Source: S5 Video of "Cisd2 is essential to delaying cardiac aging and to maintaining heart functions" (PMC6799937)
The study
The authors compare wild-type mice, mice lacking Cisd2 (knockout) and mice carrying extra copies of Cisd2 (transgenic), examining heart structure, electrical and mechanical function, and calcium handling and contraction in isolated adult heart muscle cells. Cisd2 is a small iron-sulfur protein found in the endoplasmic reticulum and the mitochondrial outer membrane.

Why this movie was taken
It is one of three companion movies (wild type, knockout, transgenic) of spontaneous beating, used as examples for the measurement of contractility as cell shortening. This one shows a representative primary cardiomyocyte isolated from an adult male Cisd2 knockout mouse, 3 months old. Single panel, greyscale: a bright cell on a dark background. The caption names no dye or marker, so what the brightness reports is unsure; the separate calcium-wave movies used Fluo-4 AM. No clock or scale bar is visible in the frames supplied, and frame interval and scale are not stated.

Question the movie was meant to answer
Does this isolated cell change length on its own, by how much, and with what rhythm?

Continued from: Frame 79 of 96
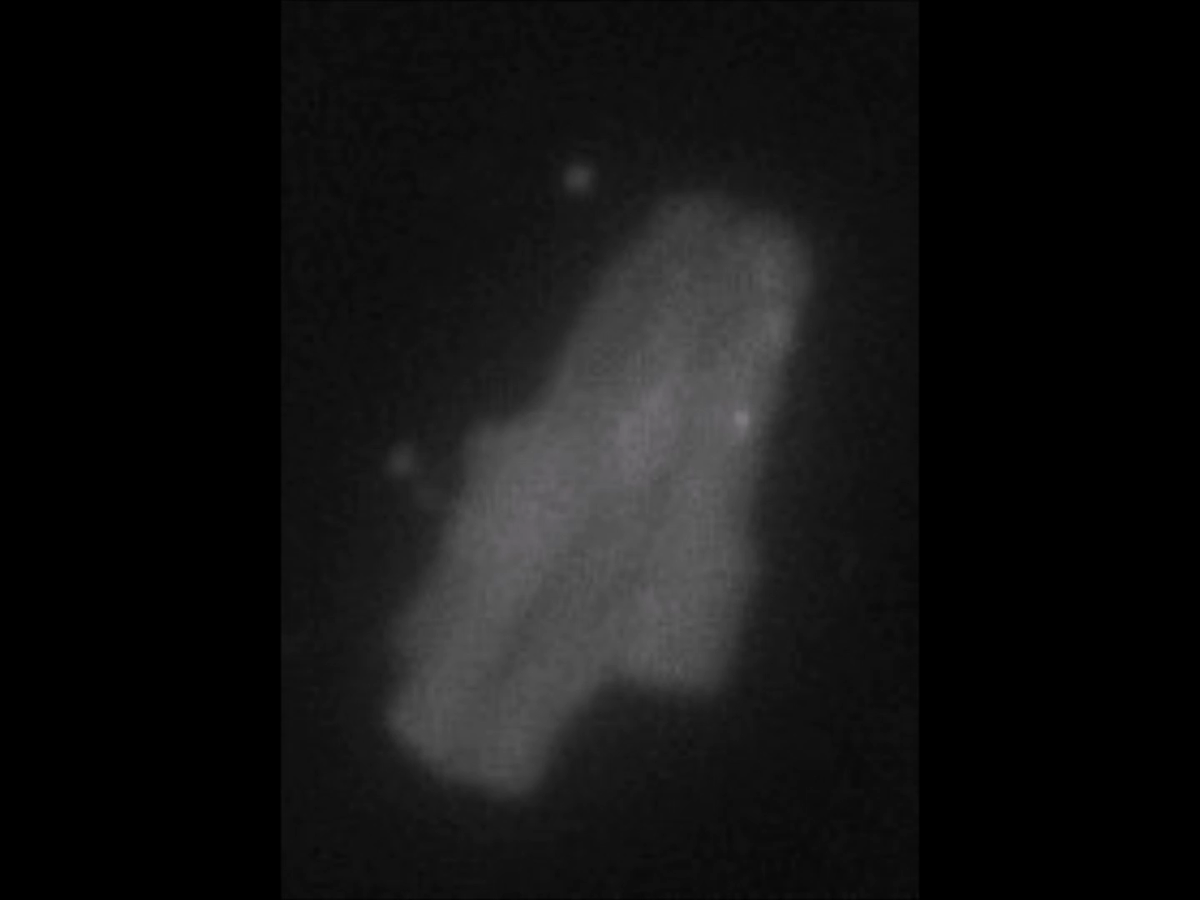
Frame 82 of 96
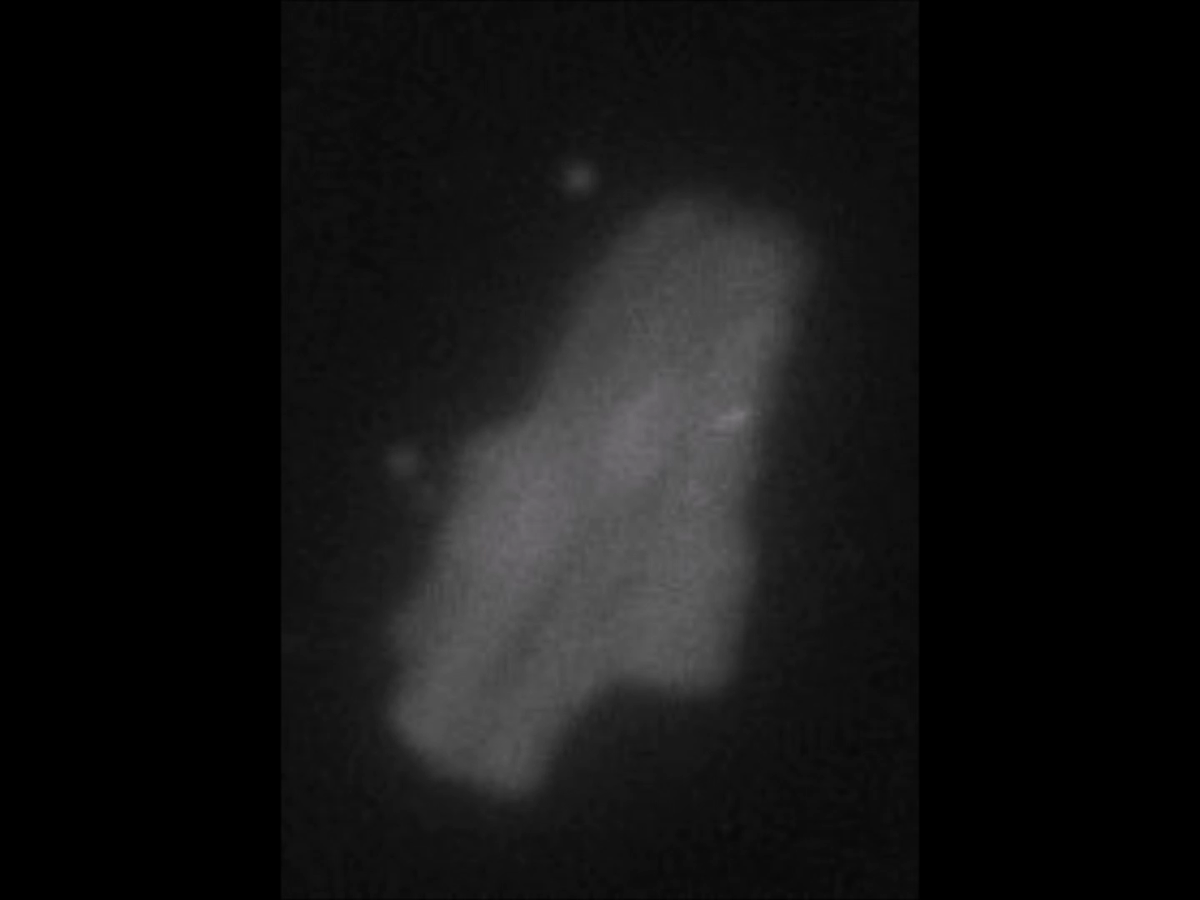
The knockout myocyte is bending again instead of settling into rest, probably because its sarcomeres are being activated unevenly across its width. The un-notched end leans away from the bright spot's flank, its tip softening, and relaxation gives way to about 1% of further shortening. The cell is now about 4% short of rest, more so beyond the spot than below it, as in the bend before the third beat. The spot is drawn into an oblique streak across the cell, which fits sideways motion during the exposure. The notched end draws in very slightly and nearby particles stay in place.

This is the second new image after the third beat was seen, much as far-end shortening closely followed the second. Early calcium release from incompletely settled stores could produce such after-activity, as it can in overloaded myocytes. The whole-cell signal rises again by about 2%, and the brightening spreads over most of the cell, not only the flank it leans toward. The lean alone would not explain that, so renewed calcium release is a fair guess if the label reports calcium. No bright front crosses the cell, and tilting off the dish remains possible.

Earlier leans accompanied a whole-cell beat or far-end shortening, so this one does not predict a fourth beat. It appears in one step after a repeated image, leaving its speed unknown.

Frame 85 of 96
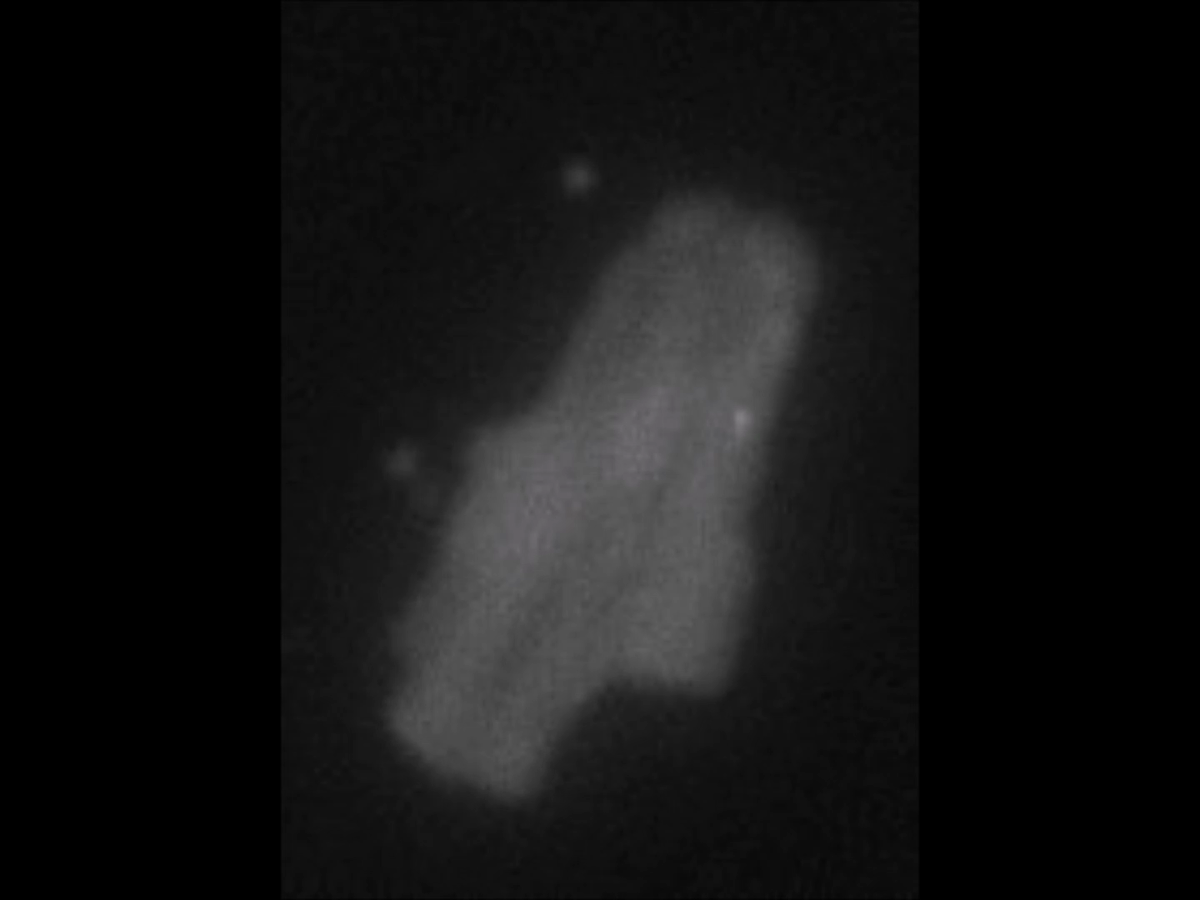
The knockout myocyte straightens and re-lengthens by nearly 2%, so this bend, like the one before the third beat, resolves without a visible full contraction. The un-notched end swings back toward the bright spot's flank, the opposite flank draws in with it, and the notched end moves out only slightly. The cell remains about 2.5% short of rest. Cross-bridges on the more strongly pulling side have probably let go as local calcium was cleared, with titin and other elastic elements restoring the shape.

The spot is compact again apart from a faint tail along the long axis, and the tip has regained its step, which fits slower motion or settling back into focus. That tail suggests the cell was still moving lengthwise during the exposure. The whole-cell signal falls by about 1% but stays about 5% above the quiet phase, so the cell looks partly activated rather than fully relaxed if the label reports calcium.

A repeated bend-and-recover pattern favours a recurring site of uneven activation, or a loosely attached end that tilts. Recovery arrives in one step after a repeated image, so a brief beat could have been missed.

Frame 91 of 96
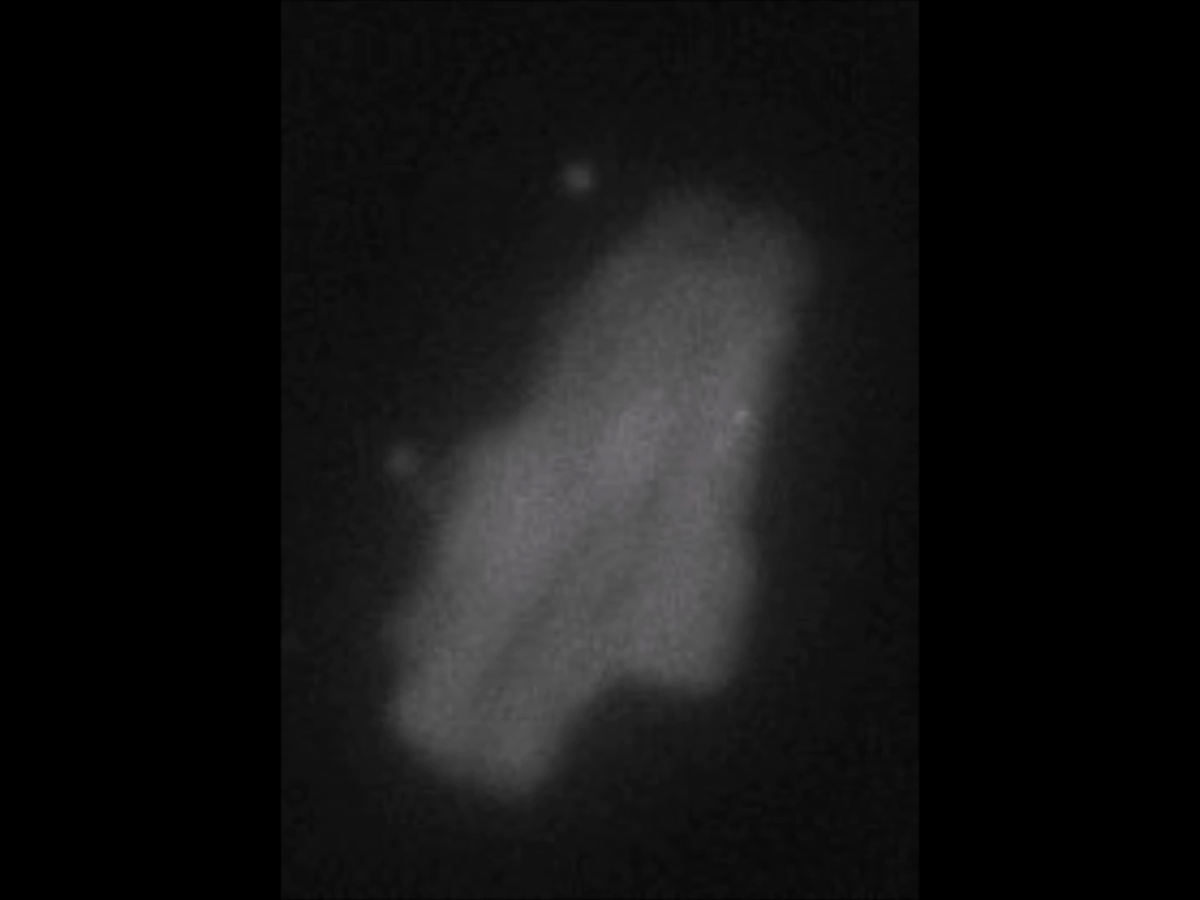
The knockout myocyte first relaxes further and then is probably caught mid-contraction, in what may be a fourth whole-cell beat. Early in the interval it gains about 1% in length and its stepped tip and the flank spot turn crisp, yet it stays about 1.5% short of its quiet-phase length and nearly 4% brighter in total. By the end, that tip has become a faint fringe at nearly full length around a brighter, rounded body set back by several percent. The spot fades with a tail pointing toward the notched end, and the notched end draws in by about 1%, while nearby particles stay sharp. The exposure therefore probably spans both extended and shortened positions, although tilt or defocus could contribute.

The spot's lengthwise tail and the drawn-in lobes suggest recruitment of the whole cell, as in the third beat. The signal brightens evenly through the body of the cell and its whole-cell sum rises by about 3%, again as in that beat, which fits a cell-wide calcium rise if the label is a calcium dye. No calcium front is visible.

If confirmed, this beat comes only five new images after the third, against about 11 and 13 before it, strengthening the case for irregular rhythm. Early store release could explain that.

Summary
This isolated Cisd2-knockout ventricular myocyte shortens without neighbours to pace it. In such cells generally, calcium released from the sarcoplasmic reticulum lets myosin pull on actin. SERCA and the sodium-calcium exchanger then clear the calcium, and elastic elements such as titin restore length. No frame interval is given, and each image is shown about three times, so the 96 frames hold only 30 new images. The cell was already contracted at frame 1, re-lengthened through frames 7–22 and rested, steady in length and signal, until just before frame 40. At frame 40 its summed signal stepped up by about 5% with almost no shortening. A second whole-cell beat followed at 43 and was relaxing by 46. The un-notched end alone then shortened (52) and recovered (55), and a bent, far-end-weighted shortening built up through 64–70 and recovered by 73. A third whole-cell beat appeared at 76 and was still relaxing at 79. Another bend with shortening (82) eased by 85, and a blurred probable fourth beat appeared at 91. After frame 40 the cell never regained its quiet-phase length, staying at least 1% short, and its signal stayed about 4–8% higher. The notched lobes moved little, probably because they stuck better to the dish. No travelling wave was visible.

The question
The movie answers this partly. The cell clearly changes length repeatedly: compare contracted frame 1 with rested frame 34, and frames 43 and 76 with their recoveries at 46 and 79. No stimulus is visible, but spontaneity itself rests on the caption. Relative to rest, shortening was about 12% at frame 1, 5% at frame 43 and 6% at frame 76, all minimum values because peaks may have been missed. Smaller events at 52, 70 and 82 reached about 3–4%, mostly beyond the flank spot. Rhythm looks irregular: whole-cell beats are about 13, 11 and possibly 5 new images apart, with regional contractions between. Sparse sampling and an unknown interval prevent a rate. The companion wild-type cell also shortens repeatedly, by up to about 17%, and does not fully re-lengthen late in its movie. Irregular, incomplete relaxation in one cell therefore cannot be credited to Cisd2 loss.

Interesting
1. The signal rose almost everywhere at frame 40 before the cell shortened, and stayed raised while length nearly recovered. Thickening or defocus would not raise the summed signal, and the background and neighbouring particles did not brighten to match, so the label probably reports something real, most likely calcium. Confidence is moderate, since the dye is unnamed and the camera and video scaling unknown. Slow reuptake is one candidate: Cisd2 is reported to bind Serca2a (PMC7731030), and in rat myocytes weaker store function raises diastolic calcium (PMC5556151). Ratiometric calcium imaging with simultaneous length tracking, with and without SERCA inhibition, would test it.

2. The un-notched end shortened while the flank spot stayed nearly still (52–55), and later bends (70, 82) shortened that end by about 7% against 3% for the rest. This could be local calcium release that failed to recruit the whole cell, with uneven activation across its width. Confidence is low to moderate, since tilting could mimic it. Fast confocal calcium imaging with sarcomere tracking and z-stacks would decide; ryanodine should abolish store-driven events, and embedding the cell in soft gel would test uneven attachment.

3. Quiet rest gave way to sustained restlessness and a shorter final gap. This could mean growing store calcium load, calcium retained between beats, or light damage if the imaging is fluorescent. Confidence is low. Longer recordings at varied light doses and caffeine-measured store content, compared across many wild-type, knockout and transgenic cells, would test it.

